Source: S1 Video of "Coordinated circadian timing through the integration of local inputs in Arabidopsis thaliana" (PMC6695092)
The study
The authors image circadian clock gene reporters across whole, living Arabidopsis thaliana seedlings under different light conditions, treatments and genotypes, and ask how clock timing in different parts of the plant is related.

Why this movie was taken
It is part of the basic description of rhythms in an intact, untreated seedling. The seedling is wild type (Col-0) carrying GI::LUC, firefly luciferase driven by the promoter of the core clock gene GIGANTEA; it was sprayed with luciferin, so emitted light reports GI promoter activity. Seedlings grew for 4 days in 12 h light-12 h dark cycles, then were imaged in constant red plus blue light at 22 °C ("LD-to-LL"), on vertical plates without added sucrose. The paper analyses cotyledon, hypocotyl, root and root tip. Single panel; false colour shows luminescence, dark purple low to pale yellow high (colour bar marked 400 to 1000). One frame every 90 min (20 min exposure), from 24 to 144 h after transfer to constant light. No clock is printed. Scale bar 0.5 mm.

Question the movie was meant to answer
How does GI::LUC luminescence change over time in each part of the seedling in constant light, and how does its timing compare between and within organs?

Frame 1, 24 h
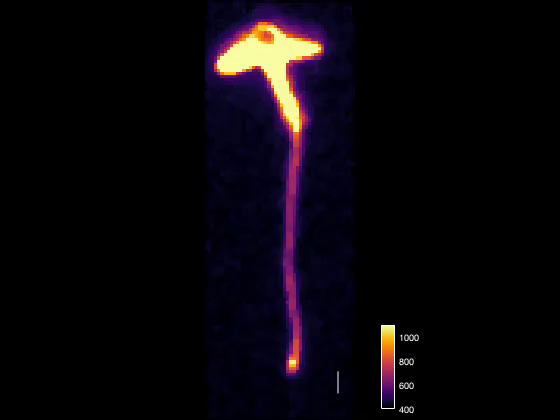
This is an intact wild-type seedling in which nearly every cell runs its own circadian clock. The clock is a transcription-translation network: morning-expressed CCA1 and LHY repress evening-phased genes such as GIGANTEA, and evening complex proteins including ELF3, ELF4 and LUX repress GI again at night. In light-dark cycles, GI therefore normally peaks late in the day. Luciferase loses activity as it turns over luciferin, so its light roughly tracks recent GI promoter activity. Constant light removes the daily resetting cue, so the experiment asks whether cotyledons, hypocotyl, root and root tip keep common time when their clocks free-run, and whether signals between cells hold neighbours in step.

At 24 h, probably near subjective dawn if transfer was at lights-on, GI::LUC is active along the whole axis but very unevenly. The cotyledons and hypocotyl exceed the display ceiling, so neither their phase nor any internal pattern can be read. Signal drops sharply at about the hypocotyl-root junction; most of the root glows weakly, and the tip forms a distinct brighter spot. The dense small cells of the meristem could explain that spot, as could an earlier local phase or better luciferin access. One time point cannot separate amplitude from timing.

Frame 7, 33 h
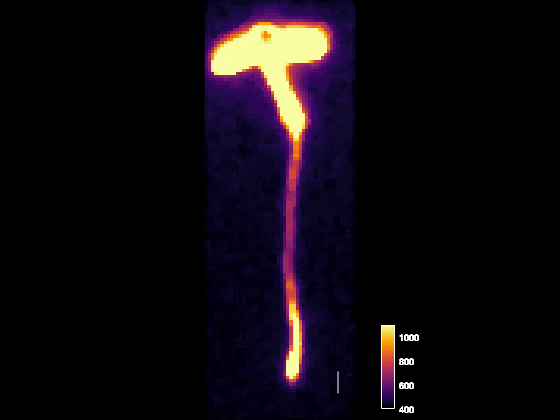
The seedling passes through its GI trough at about 26-30 h and then enters the next rise, consistent with CCA1/LHY repression lifting during the subjective day. Timing differs along the axis: the cotyledons and root tip turn by about 27-29 h, while the middle root is lowest near 29-30 h and visibly rising only from about 31-32 h. By 33 h high GI::LUC extends more than 1.5 mm shootward from the tip. The tip itself advances only slightly, so growth cannot carry bright cells that far: cells already in place are raising promoter activity in sequence. The hypocotyl base recovers by about 32 h and the adjoining upper root follows, leaving the middle root behind.

This spread could reflect cell-to-cell coupling or simply graded phases in independent clocks; the movie alone cannot distinguish them. The tip's early rise makes phase a likely contributor to its initial brightness, alongside cell density. The cotyledon signal also expands, but saturation and possible leaf movement obscure its timing.

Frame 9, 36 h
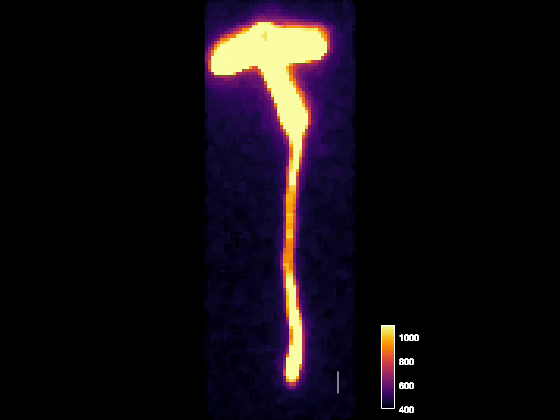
The middle root now joins the GI::LUC rise, as expected if CCA1/LHY repression has lifted there later than at either end. Its signal climbs from about 650-700 to 900-1000 in 3 h and is still rising at 36 h, near subjective dusk if transfer was at lights-on.

The high-GI zones close in from both sides: the upper one extends about 1 mm rootward from the hypocotyl base, the tip one about 0.6 mm shootward. The cells between brighten in parallel rather than waiting for a front to arrive, so the moving edge is best read as staggered cells crossing one display level. Graded phases would produce this, whether or not coupling between neighbours maintains the gradient; lower amplitude mid-root would also delay the crossing.

The glow scattered around the cotyledons stays below the ceiling and is brightest at about 34-36 h, so cotyledon output is probably already near its peak while the middle root still climbs. The small dim patch between the cotyledons tracks this glow and nearly reaches the ceiling, so much of its light may be scattered from them. Hypocotyl and tip are saturated, so their peaks cannot be timed.

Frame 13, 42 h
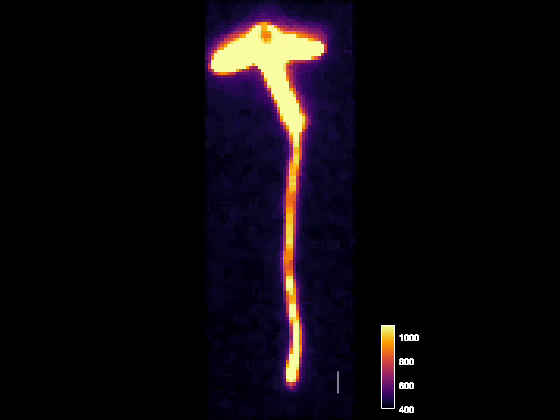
The root passes its GI::LUC peak and turns down, fitting renewed GI repression by the evening complex in subjective night; the reporter does not show which repressor acts. The middle root tops out at about 38-39 h, when nearly the whole root reaches the ceiling. By 42 h the upper and middle root have fallen together to roughly 850-1050, while the tip and much of the lower root remain saturated.

The middle root thus rises last yet drops below the ceiling among the first, so its peak is probably lower as well as later. Earlier delays in reaching that ceiling therefore overstate phase differences.

Shoot output declines sooner: the glow around the cotyledons and hypocotyl fades from about 36 h, 2-3 h before the middle root turns, and the hypocotyl's saturated band narrows. Cotyledon movement may add to this, but an earlier shoot peak is likely.

The patch between the cotyledons dims over the same hours as that glow, as expected if most of its light is scattered from the cotyledons.

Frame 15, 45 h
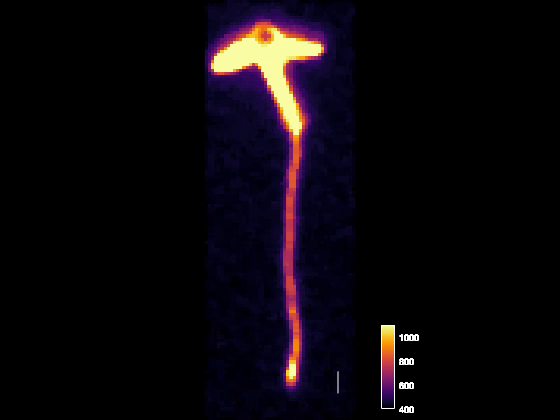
The root moves through the falling phase of its GI::LUC rhythm almost as one, with renewed GI repression now evident along its whole length. From 42 to 45 h the upper and middle root drop from about 850-1050 to 700-850. The lower root also leaves the ceiling, and saturation there shrinks from about 1.5 mm to the last 0.4 mm at the tip.

Above background, middle-root light falls by nearly 40% in 3 h, a half-life of roughly 4-5 h. Luciferase activity can outlast transcription: in mammalian cells its half-life ranges from about 2 h at 1 mM luciferin to far longer when luciferin is scarce (PMC5117186). GI transcription may therefore be falling faster than the light, with the reporter smoothing over sharper local differences.

The tip rose first yet stays saturated longest, so an earlier phase alone cannot explain its brightness; a higher expression level, a broader peak, or both must contribute.

The patch between the cotyledons falls to about 800, and the saturated hypocotyl narrows again at its edges, so the shoot is declining too, though its timing remains hidden by the ceiling.

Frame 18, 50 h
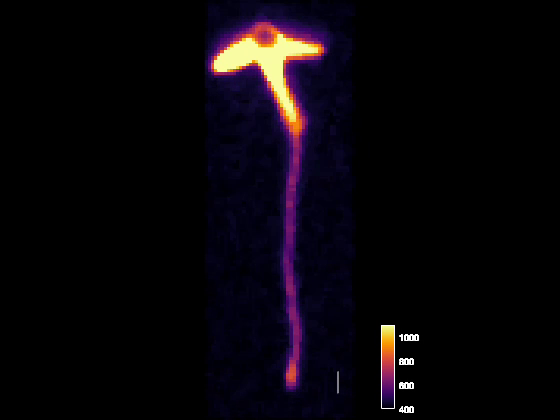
The root is approaching its second GI::LUC trough as subjective night gives way to subjective dawn, when CCA1/LHY would normally take over GI repression from the evening complex. The middle root falls to about 600 and the upper and lower root to about 630-650. Above background, middle-root light takes about 4.5-5 h to halve, much the same rate as from 42 to 45 h. A steady decay fits gradual luciferase loss with little new GI transcription, though slowly falling transcription would look similar.

The tip finally leaves the ceiling by about 48 h and reaches roughly 800 at 50 h, still about twice the middle root above background. Because that excess persists near the trough, denser cells or higher basal expression, rather than early phase alone, look likely. No part of the root has visibly turned upward yet.

The hypocotyl base drops below the ceiling to about 900-950, as it did near the first trough, and its saturated core narrows. The upper hypocotyl and cotyledons remain unreadable.

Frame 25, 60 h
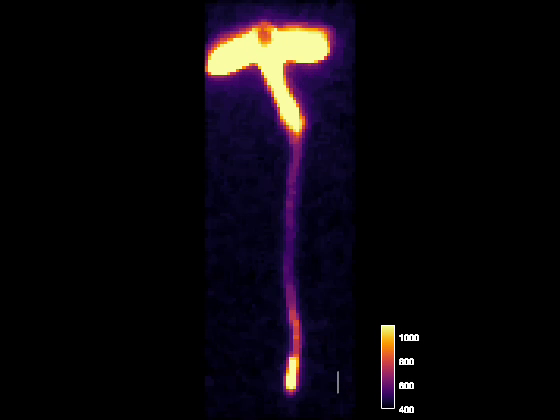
The seedling's organs now leave the GI::LUC trough one after another, as expected if CCA1/LHY repression lifts at different times along the axis. The cotyledons appear to turn first: their saturated area is smallest near 51 h and expands from about 52-54 h, with movement probably adding to the later broadening. The hypocotyl finally becomes readable, bottoming near 54 h and saturating again by 58-60 h. The root tip also turns at about 52-54 h, from roughly 700 to above the ceiling by 58 h, and raised signal then reaches 1.5-2 mm shootward.

The upper root recovers only slightly, while the middle root remains near 550 at 60 h. Because troughs are unaffected by the display ceiling, this order strengthens the case for real phase differences. The middle root was already at 650-700 and rising at 33 h, so 27 h later it lags further behind the tip. Its free-running period is probably longer, though falling amplitude could exaggerate the delay; coupling remains untested.

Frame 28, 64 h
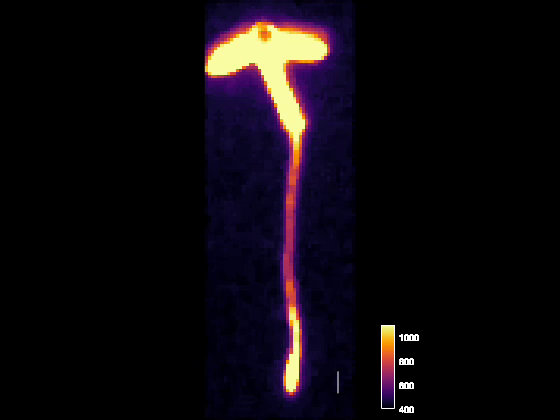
The middle root now leaves its GI::LUC trough, last along the axis, as expected if CCA1/LHY repression lifts there after both ends. Its cells turn upward soon after 60 h and climb from about 550 to 700-750, while the upper root reaches about 800-1000. The saturated tip zone grows from about 0.75 to nearly 2 mm. The spread again runs inward from both ends, but cells in between brighten together, favouring staggered clocks over a travelling front that switches them on.

The root pattern seen at 33 h recurs only around 63-64 h, about 30 h later. Lower amplitude accounts for part of that delay, because the middle root's upturns are only 28-29 h apart. The tip's upturns are about 27 h apart, so its clock probably runs faster than the middle root's, though the difference over one cycle is close to the 90 min sampling.

The hypocotyl's saturated band still widens while one cotyledon's retreats, and the glow around the cotyledons is brightest at about 62 h, so the cotyledons probably peak first, although movement could contribute.

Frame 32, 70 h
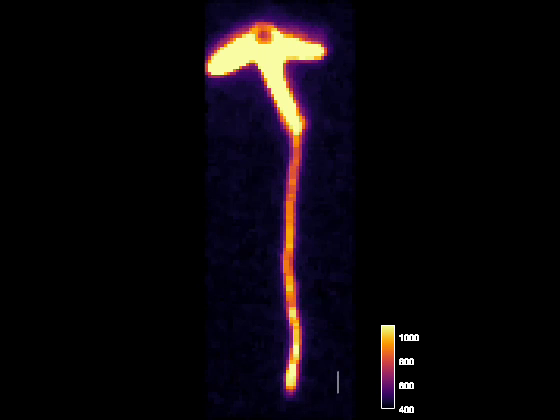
The root's clocks are now visibly out of step: the middle root approaches its GI::LUC peak while tissue on either side starts to decline, as if evening-complex repression has returned earlier at the ends. The upper root peaks at about 66-68 h and falls to roughly 800 by 70 h. Meanwhile the middle root climbs from 700-750 to about 900-950 by 69-70 h, becoming brighter than the upper root. This reversal cannot come from fixed differences in expression level, so it demonstrates a real phase difference. The lower root and tip start leaving the ceiling by 70 h.

The middle root's peak, about 31 h after its last, supports a long period beyond level-crossing artefacts. It is also lower; damped rhythms, desynchrony among cells or less luciferin could explain that. The brightest short segment, toward the lower root, was already bright at the same place during the previous fall at 42-48 h. It therefore reflects fixed local differences or pixel sampling of the curved root rather than local timing.

The patch between the cotyledons dims after about 66 h, and the saturated hypocotyl and cotyledons narrow, suggesting that the shoot is also declining.

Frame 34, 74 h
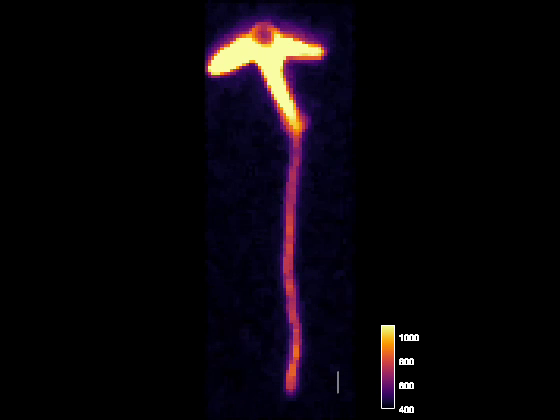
The whole root is now in the falling phase of its GI::LUC rhythm, as expected when the evening complex restores repression, but its cells are at different points in that fall. The tip and the lower 2 mm of root lose light fastest, the tip dropping from near the ceiling to about 750-800 in roughly 3 h; above background both nearly halve, probably close to the limit set by luciferase loss. Cells 0.4-0.9 mm behind the tip are now slightly brighter than it, reversing the earlier order, so the extreme tip probably leads its neighbours.

The middle root peaked around 70 h and has lost only about a third, to about 750, still above the upper root's 650-700. Compared with the previous fall, the tip returns to its 50 h level after about 24 h, whereas the middle root regains its 45 h level after about 28 h. The tip interval is shorter than the 27 h between its upturns because its saturated phase shrank from about 18 to 12 h. Falling levels therefore mix amplitude loss with period and cannot measure period alone.

The hypocotyl base drops to about 900-1000, also roughly a day after its last descent, and the cotyledons' saturated area narrows.

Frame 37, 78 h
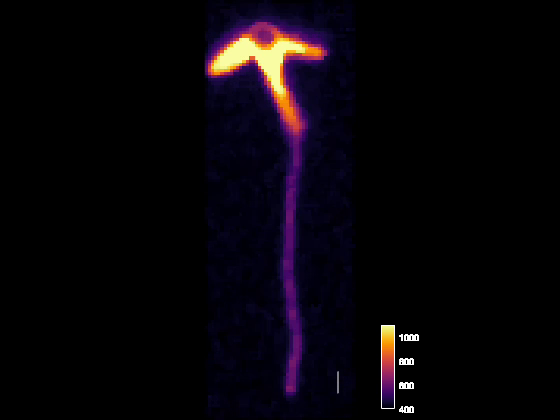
The whole seedling is now deep in low GI::LUC output, as expected when the evening complex and then CCA1/LHY hold the promoter down. From 74 to 78 h the middle and lower root fall from about 750-850 to 550-600, with light above background halving in roughly 3-4 h, again close to the probable limit set by luciferase loss. The already low upper root falls more slowly, so the axis looks nearly uniform. That does not show resynchronisation: near the trough, leftover enzyme and compressed differences hide phase.

The tip slows at about 620-650 and is again slightly brighter than its neighbours, fitting cells nearing their trough first, though no upturn is visible.

In the shoot, the lower hypocotyl drops to about 800-900 and the unsaturated zone spreads upward. One cotyledon loses saturation from its outer end inward; these gradients could be phase or expression level. The cotyledons are still dimming some 26-27 h after their apparent 51 h minimum, so their period may exceed 24 h, although declining luciferin or movement could contribute.

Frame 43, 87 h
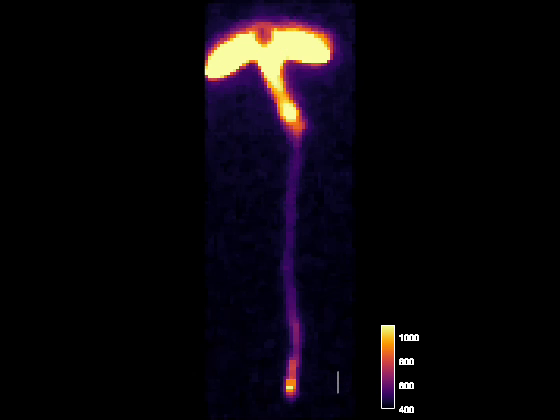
GI::LUC rises again at both ends of the seedling, as if CCA1/LHY repression has lifted there while the root between stays repressed. The cotyledons turn first: one regains saturation from its outer end at about 80-81 h, the other at about 82 h, though movement probably adds to their broadening. The lower hypocotyl bottoms near 82 h, and a zone about 0.4 mm above its base passes the ceiling by 86-87 h. The upper hypocotyl reaches its own low at about 82-83 h, but then recovers much more slowly, so the lower end leads the rise; the spot's sharpness may also reflect locally high expression.

The tip turns at about 81-82 h and climbs from about 600 to 1000, with weaker increases reaching about 1.5 mm shootward. The upper and middle root remain near 520-550 with no upturn.

The tip's upturn comes about 28 h after its last, against 27 h for the cycle before, and cotyledon and hypocotyl upturns are also 27-29 h apart. The tip thus keeps an early phase, but nothing here gives it a shorter period than the shoot.

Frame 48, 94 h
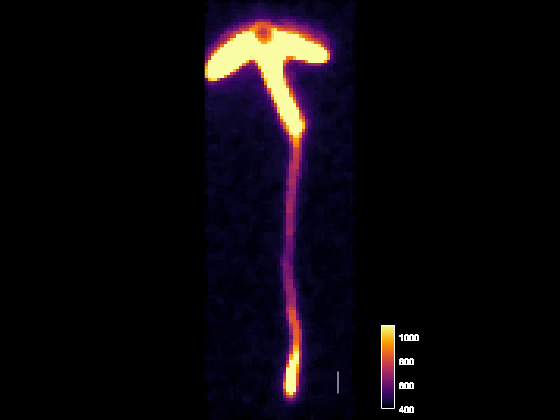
CCA1/LHY repression now appears to lift from the seedling's ends inward, as it did a cycle earlier. The hypocotyl fills past the ceiling along its length by about 90 h and at its base by about 92 h; the upper root turns up around 90 h, reaching about 700. From the other end, the near-ceiling tip zone grows from about 0.1 to 1 mm, with raised signal to about 2 mm. The middle root turns last, around 91-92 h, and is only about 600 at 94 h.

That upturn follows the previous one by about 31 h, longer than the tip's 28 h, so a longer mid-root period still looks plausible. Cells 1-1.8 mm behind the tip brighten in parallel, briefly outshining those just below them. This fits staggered clocks better than a smooth travelling front, though pixel sampling of the curved root may contribute; coupling remains untested.

The cotyledons' saturated area narrows while the hypocotyl's expands, suggesting an earlier cotyledon peak or leaf movement.

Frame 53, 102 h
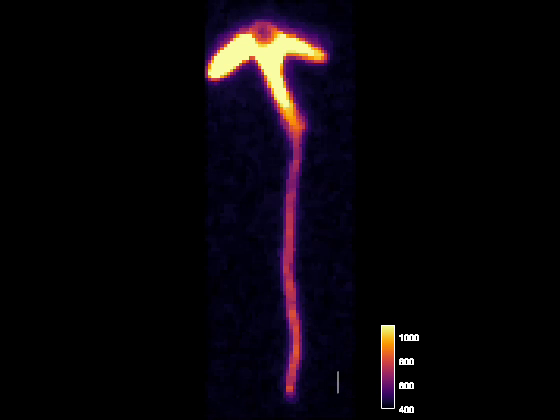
Root cells reach their next GI::LUC peak in staggered order and then fall, fitting evening-complex repression returning at different times along the axis. The upper root peaks at about 97-98 h, near 800-850. The middle root peaks at about 99-100 h, near 800, and for a second time outshines the upper root, which has already dropped to about 700. Both peaks come roughly 30 h after their last.

The tip region leaves the ceiling near 99 h. By 102 h cells roughly 0.2-0.5 mm from the end are down to about 720-760, below tissue 0.7-1 mm behind the tip at about 800-830, while the extreme end keeps a small spot near 800. Most of the tip thus leads its neighbours again, without a single smooth gradient. Its fall repeats after about 28 h, matching its upturn interval, so the tip keeps an early phase and probably a slightly shorter period than the mid-root. The middle root's peak is lower than last cycle; damping, desynchrony among cells or declining luciferin could explain this.

Hypocotyl output also declines, its base first, to about 850-900, some 26-27 h after its last descent. One cotyledon loses saturation from its outer end again.

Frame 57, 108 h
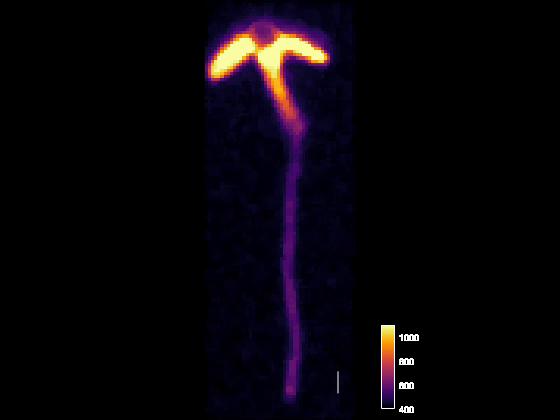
Most of the seedling goes deep into low GI::LUC output, as expected when evening-complex repression gives way to CCA1/LHY. The middle and lower root fall from about 700-800 to 550-580, with light above background halving in roughly 5 h. That is slower than the 4 h of the previous fall, as expected if a more staggered root spreads its decline over time. The upper root, already past its peak, falls least, and the root again looks nearly uniform because low signal hides phase.

The extreme tip's spot fades from near 800 to about 620. The end remains the brightest part of the root, though only slightly, much as at 78 h.

The hypocotyl's saturated zone retreats shootward and its base reaches about 680, below its earlier readings, suggesting damping or declining luciferin as well as phase. One cotyledon regains saturation to its outer end by 108 h while the other does not. This may be the next cotyledon upturn, about 27 h after the last, though leaf movement could mimic it.

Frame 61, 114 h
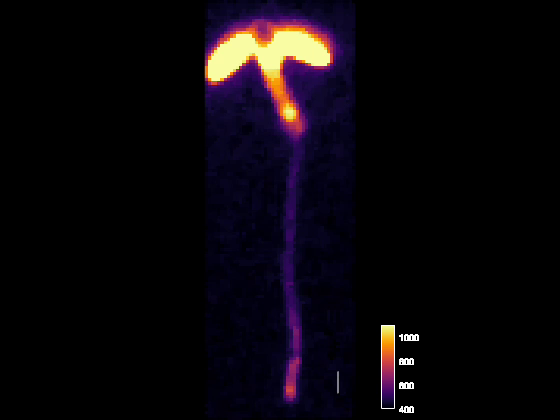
GI::LUC begins another rise at both ends of the seedling, as if CCA1/LHY repression is lifting there first, while the root between stays low. Saturation now spreads steadily along both cotyledons, so the 108 h change was probably a real upturn, about 27 h after the last, though leaf movement may still broaden it.

The lower hypocotyl turns at about 110 h. Cells about 0.4 mm above its base climb from roughly 800 to 1050-1080 by 114 h, while the hypocotyl above them first dims and recovers only slightly. The spot starts dimmer than that tissue and ends brighter, so local expression level alone cannot explain it: these cells lead in phase. The same place lit up about 28 h earlier, suggesting a reproducible local clock difference.

The root tip turns near 111 h, about 29 h after its previous upturn, and reaches about 780-800, with tissue just behind at 650-700. The upper and middle root stay near 500 and have not yet turned, so they again lag both ends.

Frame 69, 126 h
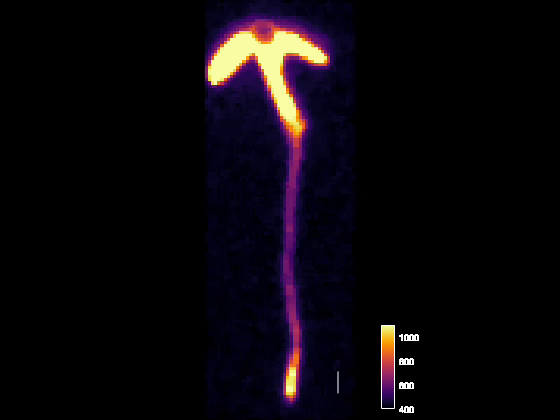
GI::LUC rises again from both ends of the seedling, and by 126 h the ends have begun to turn down while the root between them is still rising. The spot in the lower hypocotyl grows both rootward and shootward, and the hypocotyl fills past the ceiling between 116 and 118 h, about 28 h after it last did so. The cells above the spot were already near 850-900, so staggered clocks could close that gap without a switching signal.

The tip saturates by 118 h and begins to slip below the ceiling at about 126 h, some 27 h after its last exit. The upper root turns up around 119-120 h and the middle root at about 121-122 h, both roughly 30 h after their previous upturns; they reach only about 660-700 and 600. At 126 h the hypocotyl base dims slightly while the root just below it brightens. Such opposite changes in neighbouring tissues require a phase difference and show that any coupling across the junction does not synchronise them fully.

Both cotyledons' saturated areas are largest near 117 h and then retreat, and the unsaturated glow around them is brightest at about the same time. The cotyledons have therefore probably peaked while the middle root was still near its trough, although movement could contribute to the retreat.

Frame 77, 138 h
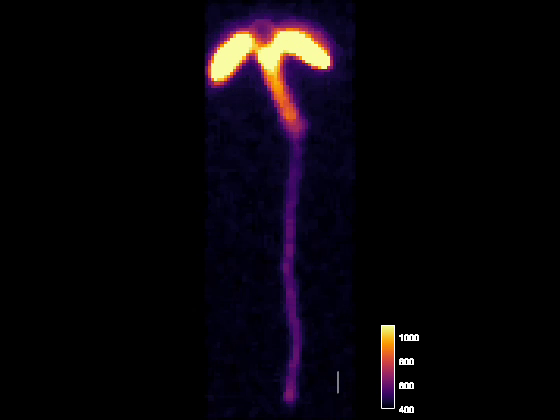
The seedling's clocks now run far enough apart for the cotyledons to begin a new GI::LUC rise while the upper hypocotyl and most of the root are still falling, as if CCA1/LHY repression were already lifting in the cotyledons. One cotyledon dims at its outer end until about 132 h and is saturated there again by 136 h; the other turns about 2 h later. This is roughly 27 h after their last upturn, though leaf movement may contribute. Meanwhile saturation retreats up the hypocotyl. Its lower part levels off near 850 from about 135 h, and the tissue just above its base, lowest then, edges up slightly, perhaps the start of its next rise.

The upper root peaks near 128-129 h and the middle root near 130 h, both around 700 and about 31 h after their previous peaks. The middle root again stays brighter later. The tip drops from the ceiling to about 750 by 130 h, dimmer than tissue behind it, then levels off near 630.

The timing pattern thus persists as root peaks shrink; desynchrony among cells, damping or declining luciferin could cause that loss.

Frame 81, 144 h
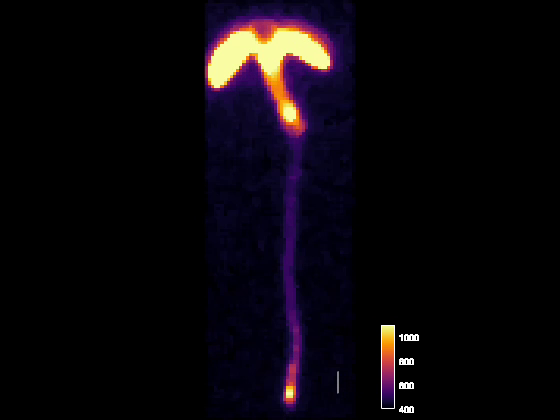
GI::LUC begins its last recorded rise at both ends of the seedling, as if CCA1/LHY repression is lifting there while it still holds in the root between. The lower hypocotyl spot climbs from about 850 at 138 h to the ceiling by 142 h, then widens. The cells above it stay near 850-900, and its base lifts only to about 750-800. The spot leads for a third cycle, at intervals of 27-28 h, supporting a reproducible local phase advance.

The tip climbs from about 620 to above 1000, roughly 27-28 h after its last upturn, with tissue just behind it at 700-750. Meanwhile the middle root still falls, from about 580-600 to 530, and the upper root stays low. Such opposite changes within one root require a phase difference. The tip's strong rise also makes uniform luciferin depletion an unlikely sole cause of the shrinking mid-root peaks.

The cotyledons keep expanding their saturated area, consistent with their earlier turn. Organ timing therefore stays staggered to the end; whether coupling shapes it remains untested.

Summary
Nearly every cell of this seedling runs a clock in which CCA1/LHY by day and the evening complex by night repress GIGANTEA, so GI::LUC light rises and falls with local clock phase. In constant light, each organ keeps cycling to 144 h, but the organs do not keep common time. Cotyledons turn up at about 28-29, 53, 80-82, 107-108 and 133-135 h, the lower hypocotyl at about 54, 82, 110 and 138 h, and the tip at about 27-28, 54, 82, 111 and 138 h. The middle root follows at about 31-32, 60, 91-92 and 121-122 h and peaks near 38, 70, 100 and 130 h. Upper root peaks come about 2 h before middle root peaks in later cycles. Each rise therefore spreads inward from both ends, with cells between brightening in parallel. The root peak shrinks from the display ceiling to about 700. I infer the repressors from known clock function; the movie shows only promoter output.

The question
The movie answers partly. GI::LUC oscillates everywhere, with cotyledons, lower hypocotyl and tip early and middle root late. The lag between tip and middle root upturns grows from about 4 to 10 h. Intervals are roughly 27-28 h in cotyledons and hypocotyl, 27-29 h at the tip, and 29-31 h mid-root. Within organs, the middle root outshines the upper root at 70-74 h, and the tip brightens while the middle root dims at 138-144 h, so real phase differences exist. The ceiling hides shoot waveforms, but the unsaturated glow around the cotyledons is brightest at about 35, 62, 90 and 118 h, suggesting cotyledon peaks some 27-28 h apart and increasingly ahead of the middle root. Cotyledon movement interferes, and this is one seedling sampled every 90 min. Coupling between cells is not tested. Earlier single-cell CCA1 imaging also found waves up and down the root, with fast rhythms at the tip and longer periods above (PMC5988422).

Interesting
Cells about 0.4 mm above the hypocotyl base lead their neighbours at 87, 114 and 144 h. They may form a local early-phase domain near the junction. In two other seedlings of this study, one root-cut and one raised in constant light, the lower hypocotyl also stands out but stays brighter than the middle hypocotyl through the troughs, so high expression probably contributes. I am fairly confident it recurs, less so of its cause. Cellular-resolution imaging with CCA1 or PRR9 reporters, unsaturated, would test this.

Middle-root peaks shrink while the tip still exceeds 1000 at 144 h. Cells there may desynchronise, as single-cell imaging indicates for root CCA1 rhythms (PMC5988422), or damp, or luciferin may run short locally. I am sure of the loss, unsure why. Single-cell reporters, luciferin re-spraying and a constitutive LUC control would separate these.

The root tip advances only about 0.7 mm in 120 h, and slows, yet its clock stays early. Phase there may therefore not depend on rapid growth; the meristem's state is unknown. I am confident of the slow advance but only guess at a cause, perhaps no sucrose or imaging conditions. Tracking growth and a cell-cycle reporter alongside GI::LUC, with and without sucrose or luciferin, would help.

